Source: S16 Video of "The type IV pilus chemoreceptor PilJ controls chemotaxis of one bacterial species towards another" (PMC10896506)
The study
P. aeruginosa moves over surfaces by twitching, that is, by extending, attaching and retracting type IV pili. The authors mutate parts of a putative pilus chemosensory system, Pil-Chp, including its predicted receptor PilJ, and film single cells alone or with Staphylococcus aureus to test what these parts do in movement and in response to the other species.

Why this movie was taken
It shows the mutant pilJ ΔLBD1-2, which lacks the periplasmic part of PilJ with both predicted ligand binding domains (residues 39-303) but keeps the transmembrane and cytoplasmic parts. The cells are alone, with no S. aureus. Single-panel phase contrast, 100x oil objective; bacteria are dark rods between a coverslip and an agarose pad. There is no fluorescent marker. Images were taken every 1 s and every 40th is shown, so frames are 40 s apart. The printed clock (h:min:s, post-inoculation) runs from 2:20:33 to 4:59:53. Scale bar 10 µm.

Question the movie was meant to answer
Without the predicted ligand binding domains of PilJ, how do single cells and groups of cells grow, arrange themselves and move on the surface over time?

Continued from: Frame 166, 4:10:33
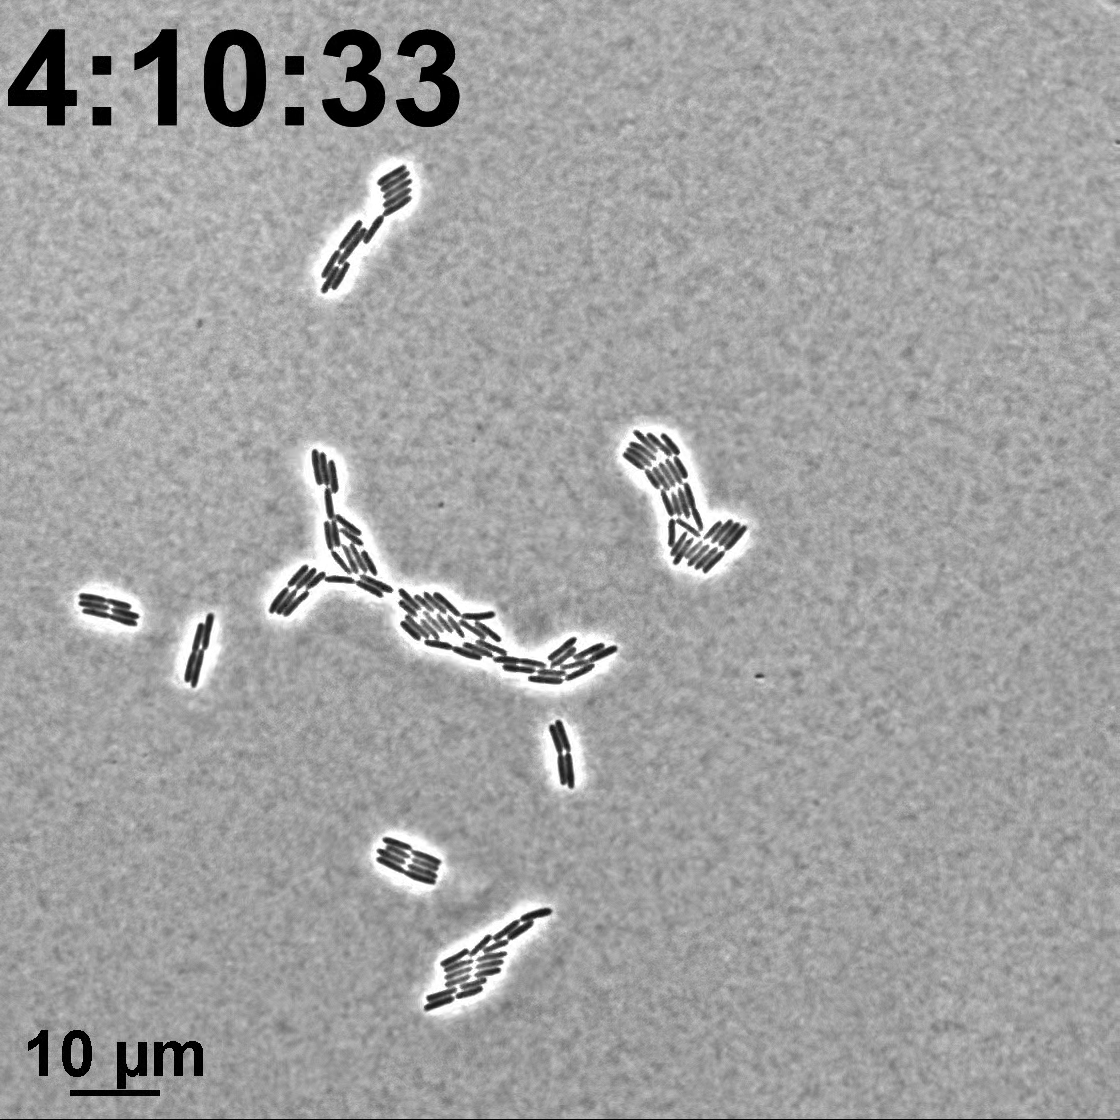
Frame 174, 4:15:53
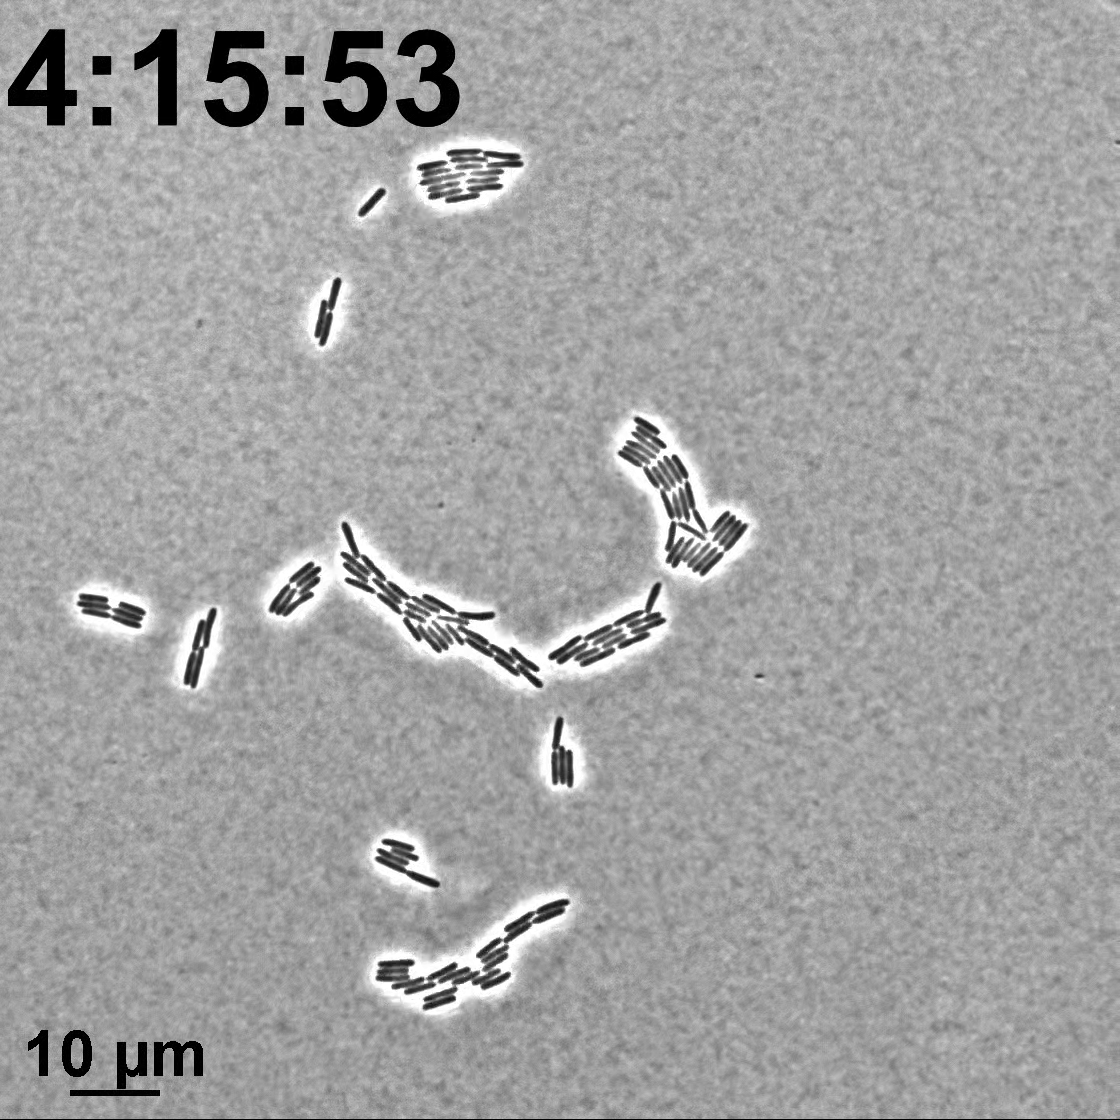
The mutant cells have entered their fastest burst so far, with groups breaking off, fusing and travelling on together. An arm of roughly seven or eight rods tears from the main raft by 4:11:13 and crosses open surface at about 6–10 µm/min, faster than any earlier packet. By 4:13:13 it has fused with the distant group. Together they pack into one aligned raft that turns and leaves lengthwise at about 8 µm/min, stranding two or three rods and then a single one along its path.

That speed further favours pilus retraction over growth. Pili may also bind neighbouring cells, since the receiving group stretched about 2 µm toward the newcomers before contact, but one meeting cannot prove attraction.

The raft's opposite arm breaks away and advances about 6 µm, mostly by 4:12:33, then stalls. An eight-rod group loses about three rods as a similar block appears on the nearby large packet, so these probably switched groups. Other clusters barely travel.

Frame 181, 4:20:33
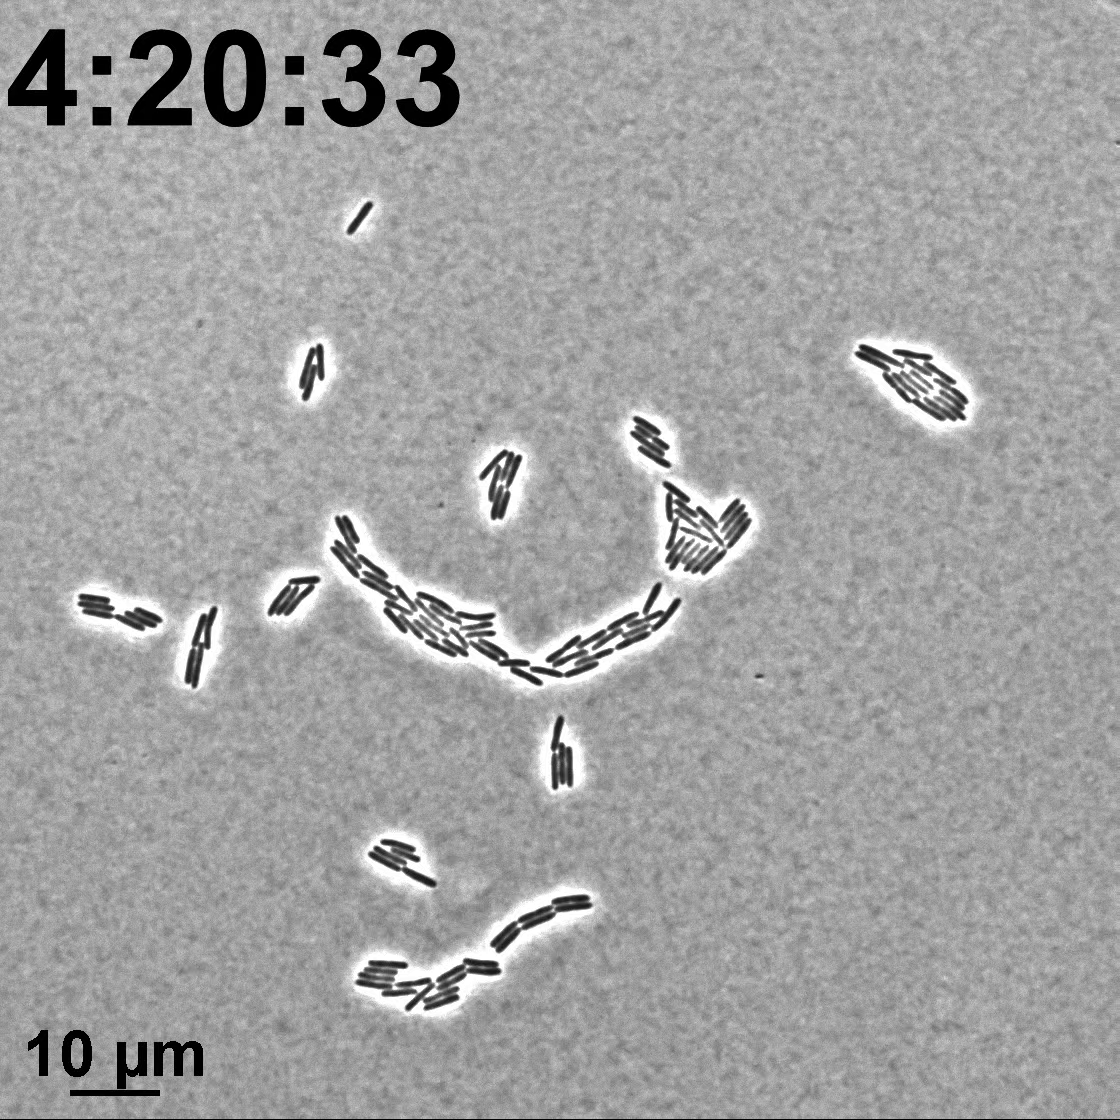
The mutant's large aligned raft sustains fast collective travel, so the previous burst was not a single jerk. Its roughly 16 or more rods stay together for over 50 µm at about 10–15 µm/min, tightening into a tapered, lengthwise pack that turns gently along its path. A persistent heading suggests the cells' pili pull mostly from the same end, while side-by-side contacts may keep them aligned.

On the large packet near the colony, about six end rods swing out by 4:19:13, break off by 4:19:53 and move away at about 8 µm/min; about four more lie separated behind them. Lower down, another packet's front chain parts from its rear as the two ends shift apart, consistent with opposing pulls. Meanwhile, rods close the narrow gap in the main raft.

The stranded two or three rods move about 7 µm back toward the colony. The lone rod beside them shifts about 2 µm, then stops, so single cells can apparently move at least briefly. Other small groups barely travel.

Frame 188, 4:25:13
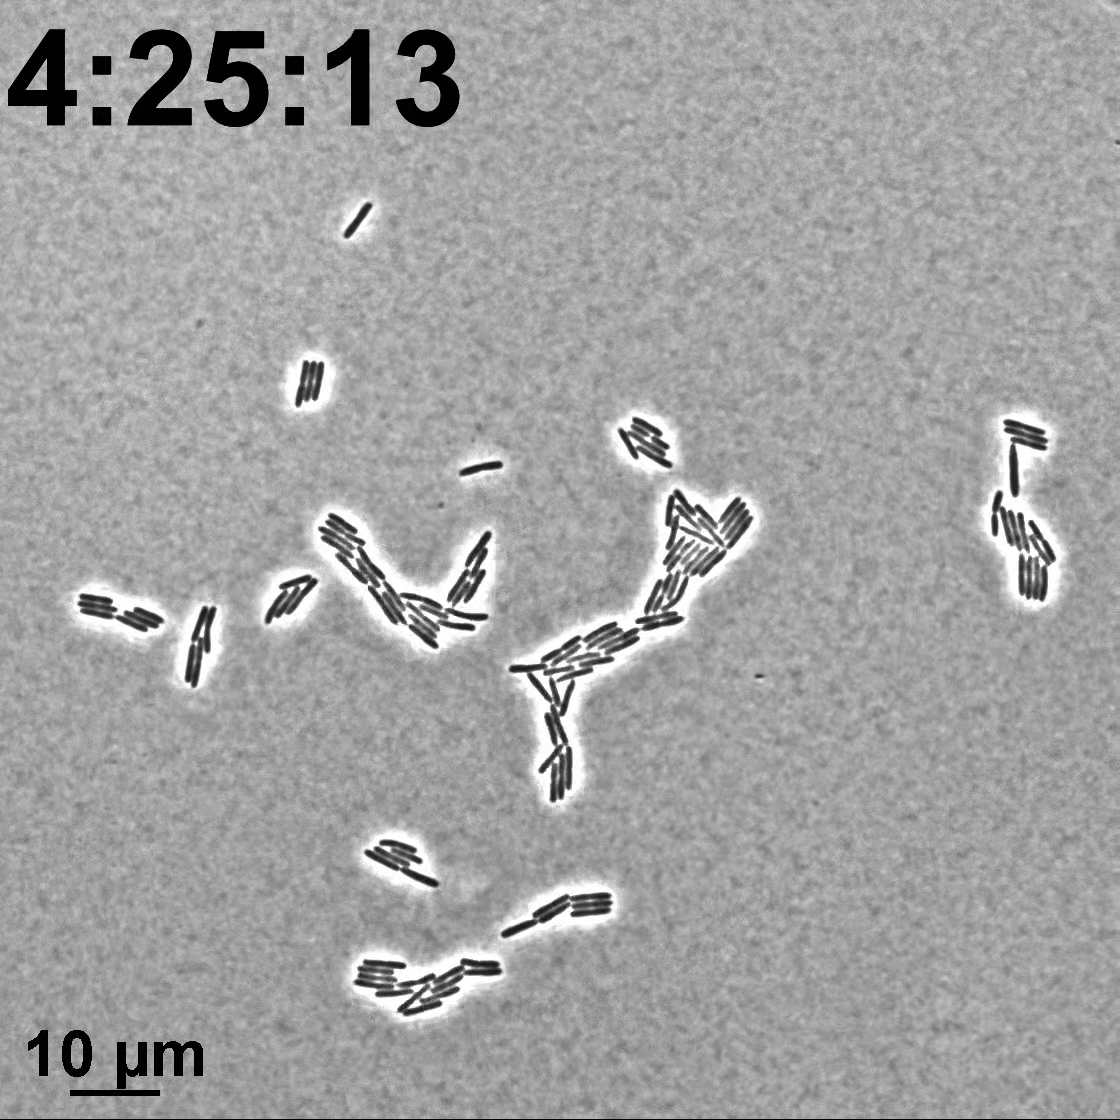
The mutant cells keep exchanging group members: the main raft tears in two while its pieces join other groups. Rods at one end link with the nearby fan-shaped packet by 4:23:13. At the raft's thin middle, several rods then turn outward and cross about 5 µm to the small four-rod group by 4:23:53, while that group stays nearly still. The raft snaps beside this new branch by 4:24:33, as expected if cells pull on opposite sides of a weak link.

Within the colony, one rod swings out of a small group and is left behind, while its neighbours travel lengthwise at about 3–5 µm/min and join the other raft fragment by 4:25:13. Repeated joining suggests that pili grip neighbouring cells, but chance meetings could also explain it.

The fast-travelling raft turns, slows after about 4:22 and stretches, with three or four crosswise rods trailing behind a single bridging rod. Its shared heading, and probably coordinated pulling, has broken down. The lone rod at the edge stays put.

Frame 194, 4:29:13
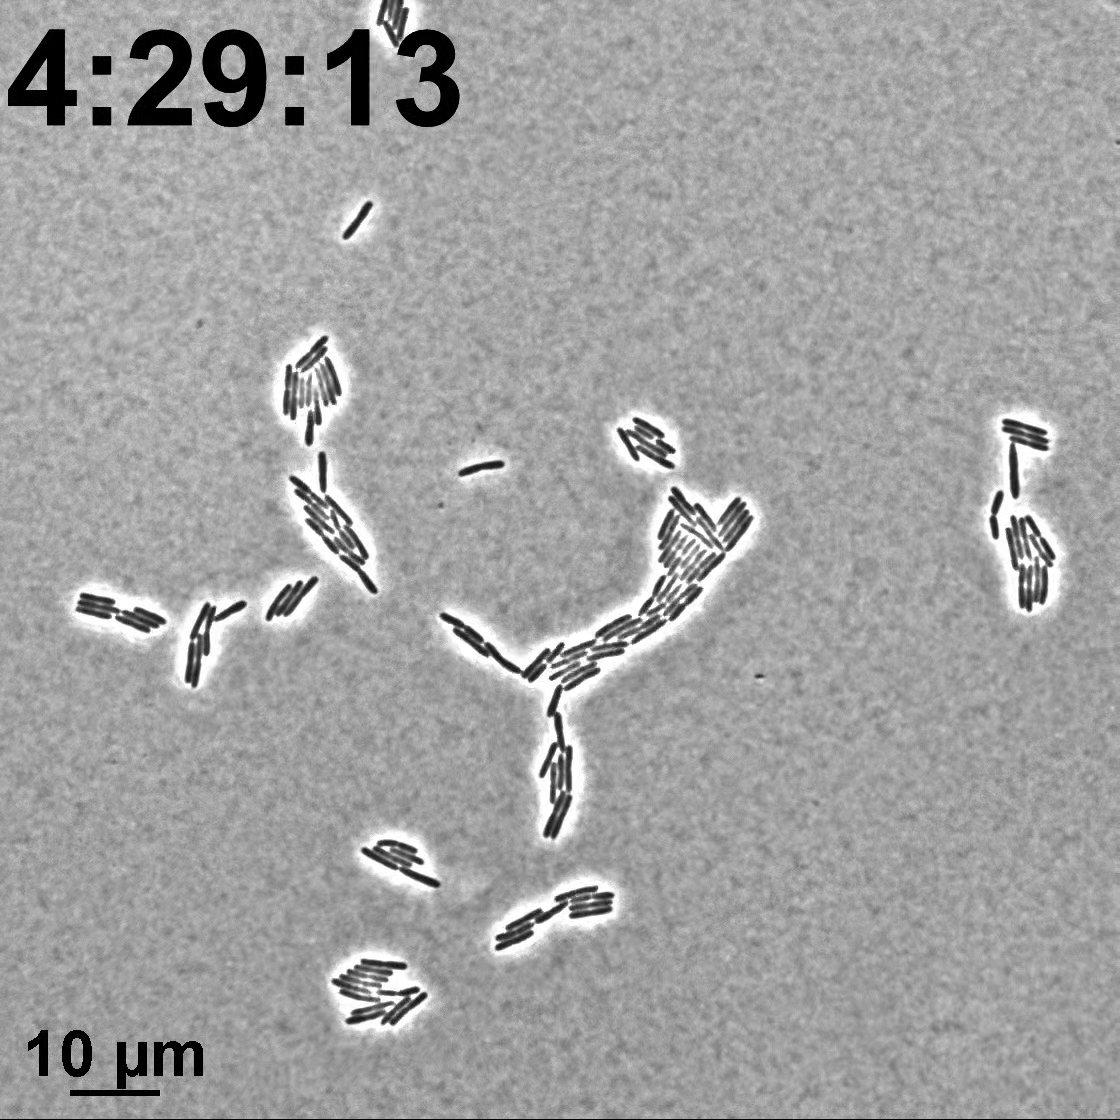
The mutant cells again pull groups apart and join them, and this time one group briefly bridges two others. The smaller raft fragment first folds its side arm into line. After 4:27:13 its front runs toward the stranded three rods at about 10–16 µm/min, while its rear rods close the roughly 3 µm gap to the main raft. By 4:28:33 one thin chain links all three. It has snapped in two places by 4:29:13, leaving about three rods on the main raft and several fanned around the three. Both ends probably pulled on neighbours until the weakest contacts gave way.

Two or so rods from the lowest packet cross to its neighbour by 4:27:13. One rod leaves a small group after 4:27:53 and crosses about 5 µm alone to another group. This weakens the idea that travel needs side-by-side neighbours, though two isolated rods stay put. Repeated contacts suggest pili gripping nearby cells, without proving attraction. The former fast raft repacks but stays stalled, and a few rods enter the field from elsewhere.

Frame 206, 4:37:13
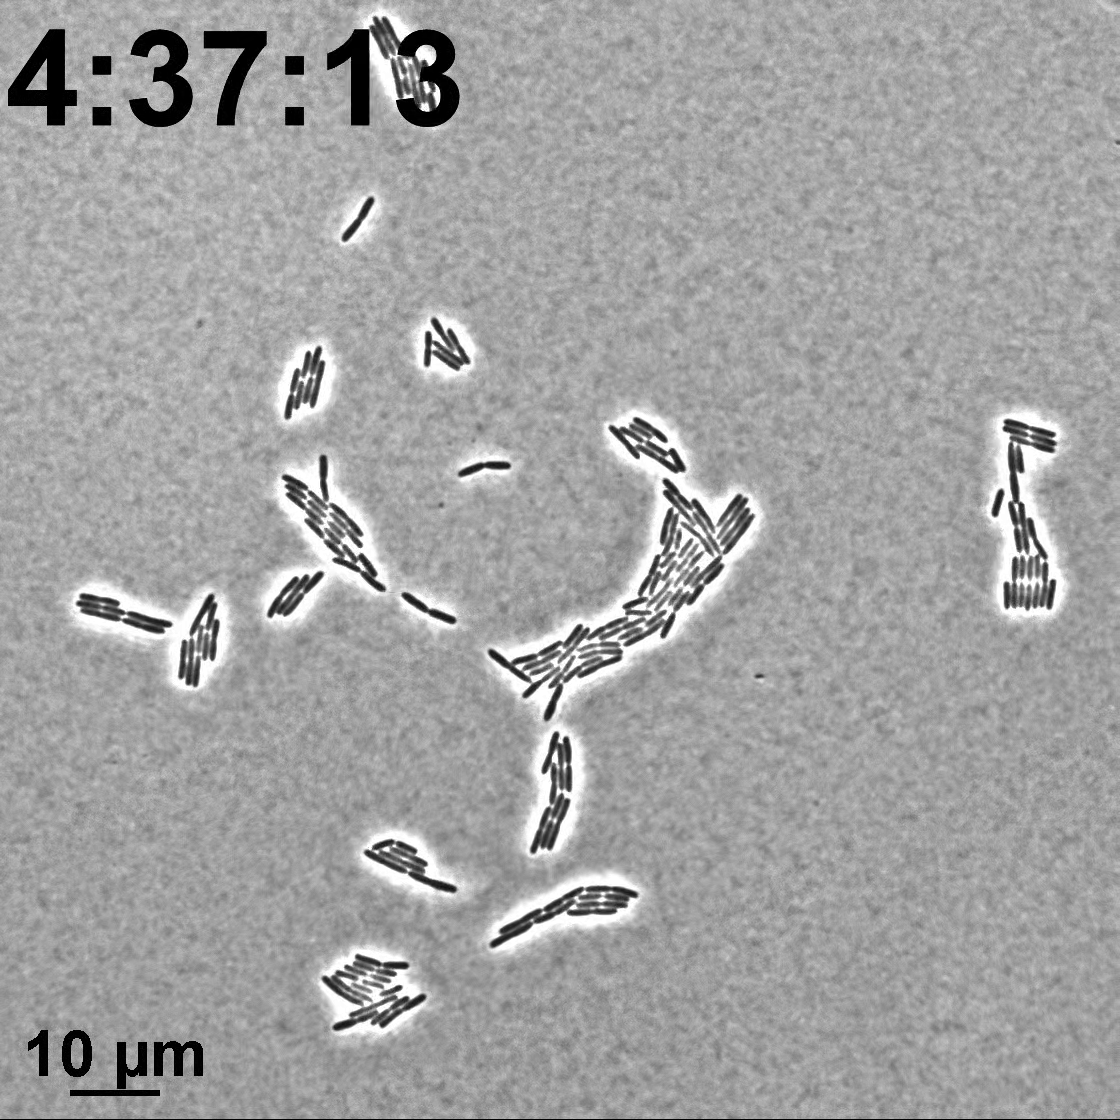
The mutant cells make another fast dash, then reverse. About seven or eight rods shoot by 4:30:33 from the fan that formed around the stranded three, leaving about five behind, and travel lengthwise at roughly 10–12 µm/min to merge with newcomers at the colony's edge by 4:31:53. By 4:33:13 a thin chain extends back. About five rods break off and return at about 6–7 µm/min, then splay and stall by 4:35:53. These may include the same cells, so a switch in pulling pole is likely but unproven.

The packet ran right over the position of the lone edge rod, yet a rod remains there in the same orientation. If it is the same cell, neighbours alone did not mobilise it, which favours inactive pili or firm adhesion. Both isolated rods lengthen and pinch at mid-cell, so they are growing normally.

The main raft sheds its lower branch by 4:31:53. Two end-to-end rods detach from its side arm after 4:35:13 and move about 4 µm toward a neighbouring group, while the raft's core mainly grows and repacks.

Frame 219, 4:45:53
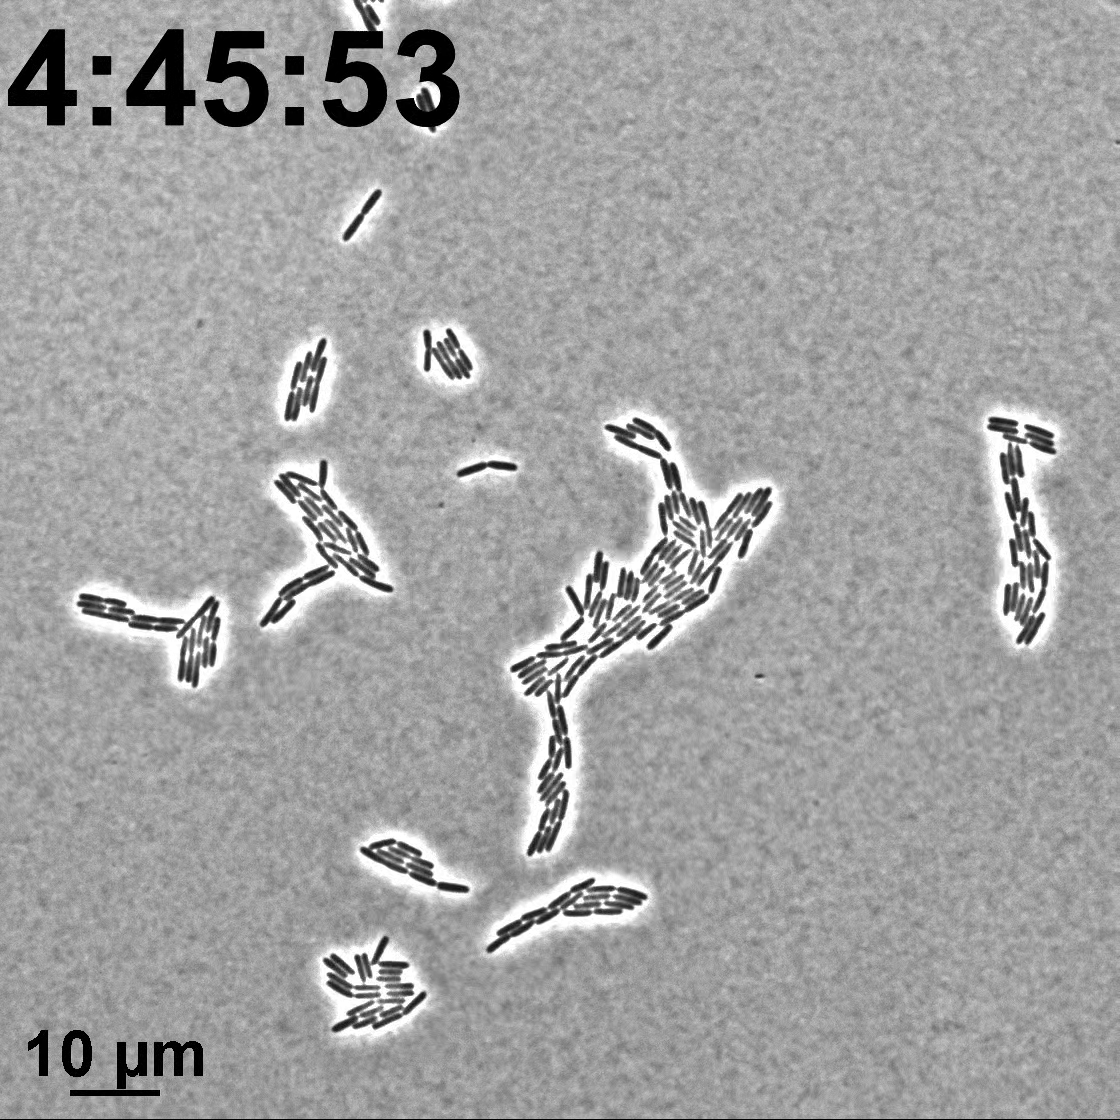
The mutant cells are now mostly reconnecting, as rods move out to bridge gaps between groups that largely hold position. Front rods of the shed lower branch close its roughly 2–3 µm gap to the main raft by 4:39:53 while its rear stays put, leaving a drawn-out chain. The fan-shaped group's rods also link to the raft. Pili gripping neighbours would explain such bridging, with growth helping to close the smallest gaps.

The two detached end-to-end rods join the neighbouring group by 4:39:53. One rod then stands alone in the gap to the raft at 4:40:33, and another crosses alone to the raft by 4:43:53. Two rods travel back side by side and apparently reach the group by 4:45:13. Exchange is therefore two-way and single rods can travel, though individual identities are uncertain. That group then links with the small four-rod group on its other side.

Inside the raft, rods swing out from the concave side after 4:39:53, thickening and straightening the arc; rotation this quick probably needs pilus pulling as well as growth. The stalled former fast raft stirs after 4:44:33, its crosswise end block turning lengthwise and advancing about 3 µm. Both isolated rods lengthen in place.

